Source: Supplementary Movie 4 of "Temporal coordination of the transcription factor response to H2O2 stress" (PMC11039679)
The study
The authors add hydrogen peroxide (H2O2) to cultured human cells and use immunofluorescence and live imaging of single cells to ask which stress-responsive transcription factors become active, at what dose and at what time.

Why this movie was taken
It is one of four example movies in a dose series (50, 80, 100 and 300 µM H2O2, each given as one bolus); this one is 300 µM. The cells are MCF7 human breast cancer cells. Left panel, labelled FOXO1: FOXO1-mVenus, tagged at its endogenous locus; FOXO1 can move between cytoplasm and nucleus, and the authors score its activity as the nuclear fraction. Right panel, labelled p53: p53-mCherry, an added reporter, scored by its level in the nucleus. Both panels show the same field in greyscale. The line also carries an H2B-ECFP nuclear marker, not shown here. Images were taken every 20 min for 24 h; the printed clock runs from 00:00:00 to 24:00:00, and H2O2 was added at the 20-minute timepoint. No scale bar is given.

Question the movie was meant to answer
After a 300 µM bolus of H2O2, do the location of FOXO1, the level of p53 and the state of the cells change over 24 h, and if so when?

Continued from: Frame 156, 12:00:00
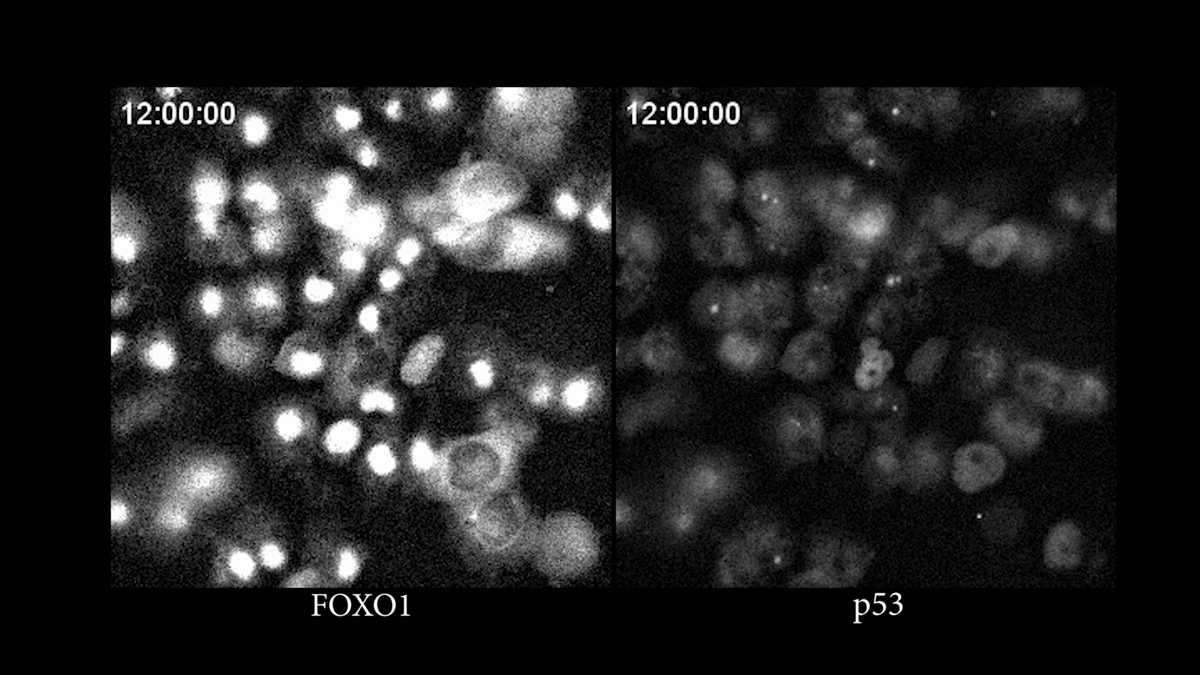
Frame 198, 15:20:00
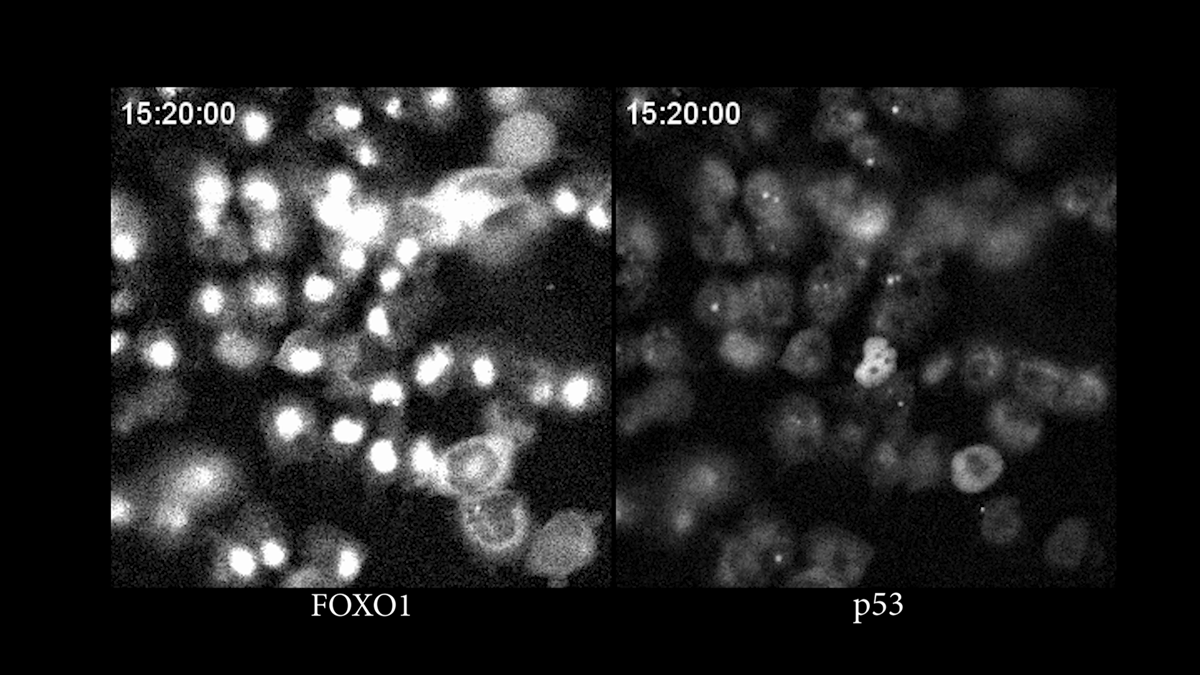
P53 keeps climbing in the cells that hold FOXO1 out of the nucleus. The central lobed nucleus gains p53-mCherry throughout, and the FOXO1-ringed lower-right nucleus rises until about 14:40 and then holds, consistent with continuing synthesis plus unresolved damage signalling. The lobed nucleus has kept its shape and p53 for hours, which makes early fragmentation less likely. The neighbour just below the ringed cell shows sharp FOXO1 exclusion and a modest p53 rise, so there export recovered first and p53 followed.

Late collapse continues. The central oval nucleus that held both factors shrinks to about half its p53-marked area after 13:00. FOXO1 and p53 both become compact and brighter, and total p53 changes little, so this is concentration of existing protein, not p53 induction or loss.

Other cells diverge. The lower-right edge cell spreads again while its nuclear p53 falls by nearly half, perhaps reflecting repair or weaker damage signalling. The angular upper-right cell keeps its p53 nucleus to 13:20, rounds by 13:40 and blurs by 14:00; detachment or lysis is possible. Its large neighbour shows a FOXO1-poor nucleus with faint p53 from about 14:00. The uppermost cell gathers FOXO1 into its nucleus by 13:20, then rounds with even FOXO1 by 15:20.

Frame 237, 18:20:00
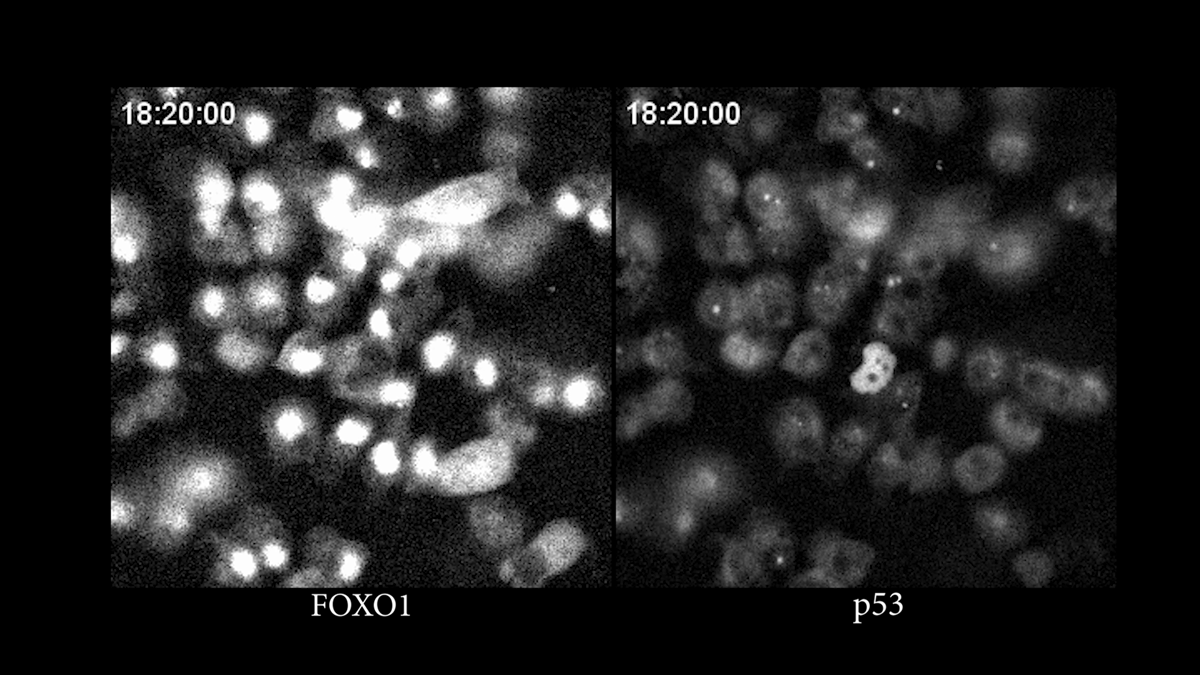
Late death is now reaching the cells that had recovered FOXO1 export, so that recovery only delayed failure in some of them. In the lower-right ringed cell, nuclear p53-mCherry holds until 17:00, then falls by about 40% by 18:20. Over the same frames the FOXO1 ring fades, and FOXO1 is even across a smooth, elongated cell by 18:00 to 18:20. p53 loss and transport failure come nearly together, which fits a leaky envelope or energy loss; MDM2-driven degradation could add to it.

Its lower neighbour smooths out by 17:40, then loses most FOXO1 by 18:00. A rounded upper-right cell drops its FOXO1 within 20 minutes, by 15:40; such speed fits membrane rupture, or detachment, better than degradation. Both leave broad remnants whose p53-channel signal strengthens after FOXO1 has gone, probably autofluorescence of dead cells rather than p53. The large cell beside the upper-right one loses its FOXO1-poor nucleus by 16:40.

The central lobed nucleus still excludes FOXO1, and its p53 levels off at a high value from about 16:20, so p53 loss elsewhere is unlikely to be simple bleaching. The lower-right edge cell contracts, leaving a small FOXO1-poor nucleus with weak p53 at one end.

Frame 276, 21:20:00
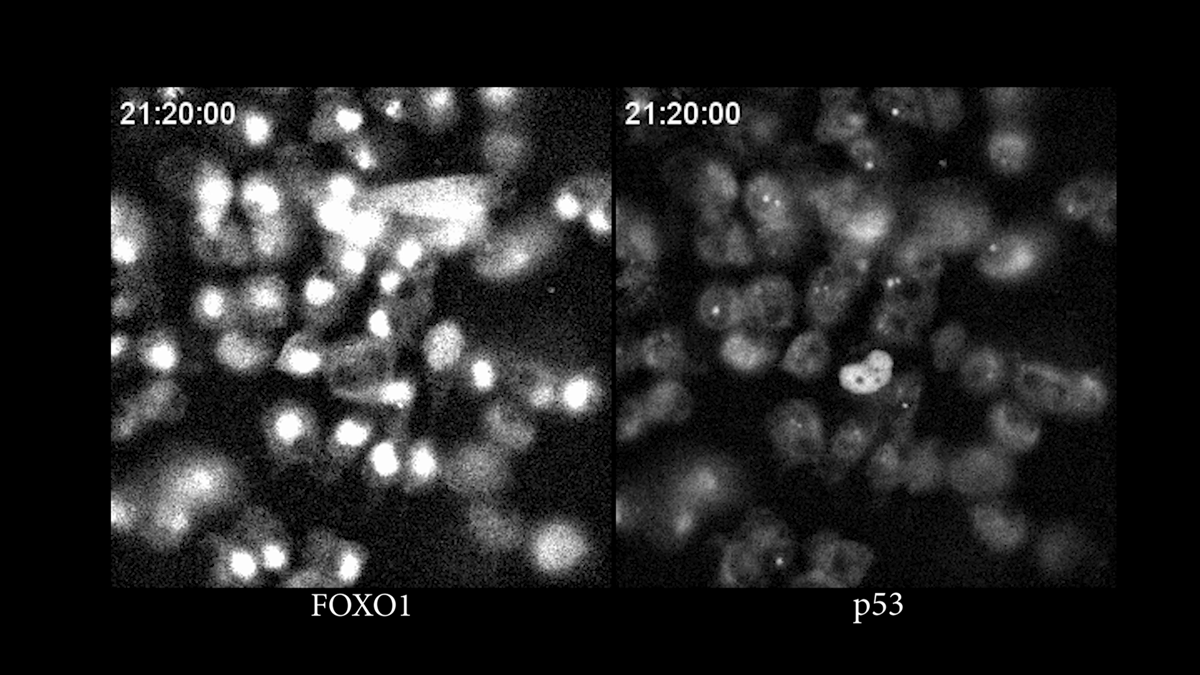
Delayed death has now nearly emptied the p53-responding group. The smooth, elongated lower-right cell, once FOXO1-ringed and p53-positive, still holds its FOXO1-mVenus at 18:40 but has lost most of it by 19:00, leaving a dim, broad remnant in both channels. So abrupt a loss fits membrane rupture after transport had already failed, although detachment remains possible. The lower-right edge cell briefly re-extends with a FOXO1-poor nucleus at 18:40, has even FOXO1 by 19:00 and is fully round by 21:00; its weak p53 nearly disappears by 21:20, so it is probably failing too.

The central oval nucleus that collapsed after 13:00 does not behave like a fixed pyknotic body. It rounds up and shifts by 18:40, with FOXO1 spreading wider than the brighter p53 region, then enlarges and dims in both channels after 20:20 as a faint process appears below it. It may be a contracted but still mobile cell; late swelling with leakage is the alternative.

The central lobed cell keeps strong, steady nuclear p53-mCherry and a relatively FOXO1-poor nucleus, which reorients by 21:20. Unresolved DNA damage probably sustains its p53. The bright upper-right cell fans out with even FOXO1, suggesting it can still change shape.

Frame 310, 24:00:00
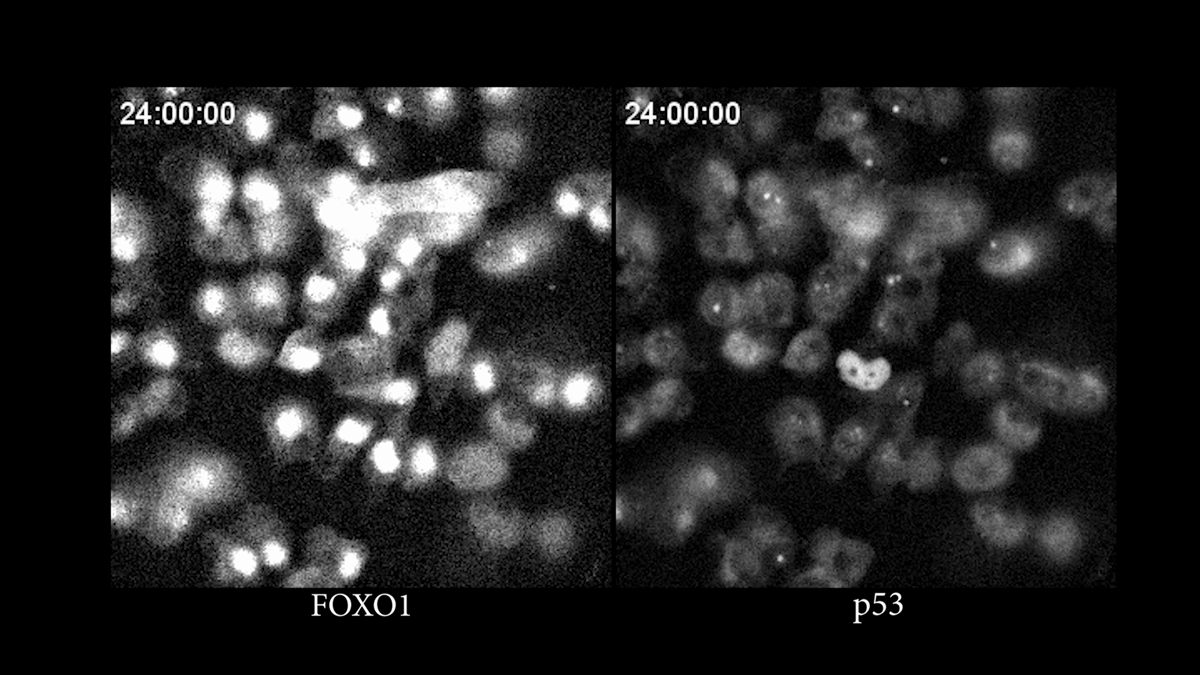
By 24 h one clear p53 responder remains in this field, and the rest of the population is mostly dead or static. The central lobed nucleus keeps strong p53-mCherry with dark nucleoli and bends into a deeper U. Its intact outline argues for a live, deformable nucleus with persistent damage signalling rather than fragmentation. FOXO1 exclusion there is weakening.

The failing lower-right edge cell keeps even FOXO1 through 21:40, then loses most of it by 22:00, which fits membrane rupture or detachment. Its p53-channel signal becomes broad afterward, as in other remnants, probably autofluorescence rather than p53 activation.

The FOXO1 body right of centre, once the collapsed oval nucleus, elongates and tilts repeatedly, and from about 23:00 its faint p53 signal is strongest at one end. This fits a contracted living cell better than passive swelling, though neighbours could push it. Most other collapsed nuclei stay unchanged.

Over the whole movie, sustained FOXO1 entry came within about an hour of the bolus and mostly preceded nuclear collapse. p53 rose hours later in a few cells: those that excluded FOXO1 again made and kept the most, but it also rose where FOXO1 was even or nuclear.

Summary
MCF7 cells hold FOXO1 in the cytoplasm through AKT signalling and keep p53 low through MDM2, so existing FOXO1 can move quickly while p53 must accumulate. Around the 300 µM bolus, FOXO1 made a brief, partial nuclear entry at 00:20, was excluded again at 00:40, then entered most nuclei by 01:20 and nearly all by 02:20. p53-mCherry stayed near baseline through this period.

From about 05:00, FOXO1-locked nuclei shrank abruptly into compact bodies: 7 of 24 followed nuclei by 05:20, 12 of 22 by 07:00 and about 70% by 10:00, probably reflecting cell death. A minority returned FOXO1 to the cytoplasm. A few cells gained nuclear p53, first from about 03:20 and more strongly from 09:00 to 15:20, probably because they regained redox balance and protein synthesis while DNA damage persisted. Recovery was often temporary: between about 09:00 and 22:00, several cells rounded and lost FOXO1, and p53 positives were lost with them. By 24:00 one lobed nucleus remained strongly p53-positive.

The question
The movie answers partly. FOXO1 location clearly changes: mostly excluded at 00:00, nuclear in most cells at 01:20, and excluded again in a few at 07:00 and 15:20. Nuclear p53 does not rise generally; it rises late in a minority, seen best at 15:20, and only one strong nucleus remains at 24:00. The p53 channel as a whole brightens nearly threefold, but mostly as diffuse, cell-wide signal that appears around collapsing nuclei from 06:00 to 07:00, probably autofluorescence; scoring it as p53 would mislead. Cell state deteriorates, with just over half of the followed nuclei compacted by 07:00 and most unchanged after about 10:00, but without a death marker, neither death nor its type is proved. The companion movies suggest dose dependence: at 50 µM FOXO1 stays mostly cytoplasmic, and at 100 µM it enters, leaves by 06:00 and many nuclei then show p53. One field per dose and no untreated movie cannot give response frequencies or prove peroxide is the cause.

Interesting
First, FOXO1 reversed direction before its sustained entry (00:20 to 01:20). The same one-frame flattening follows the addition at 50, 80 and 100 µM, so it is probably shared handling or a response to very little peroxide, not a 300 µM effect. I am fairly sure of the reversal, less of its cause. Vehicle addition, faster imaging and AKT and JNK reporters would test it.

Second, p53 rose most where FOXO1 was excluded again, but the link is loose: a lower-right cell reached its p53 plateau by 08:00 with FOXO1 nuclear, and an upper-right cell rose with FOXO1 even. Fully locked cells did not gain p53; the central oval nucleus merely kept its early level and concentrated it on shrinking. Peroxide clearance may permit p53 synthesis, or nuclear FOXO1 may lower p53 by raising MDM2, as reported in MCF7 cells (PMC11021968). I am moderately sure of the association in these few cells. A HyPer peroxide sensor, a translation assay and MDM2 inhibition in tracked cells would separate these explanations.

Third, many collapsed nuclei kept bright FOXO1 for up to 17 hours without obvious fragmentation. This could mean necrosis with FOXO1 trapped on condensed chromatin, and dead cells could then score as FOXO1-active. One such nucleus later moved and re-expanded, so collapse alone may not prove death. Retention is clear; the mechanism is uncertain. Membrane dye, a caspase reporter, PARP inhibition and FOXO1 photobleaching would test it.

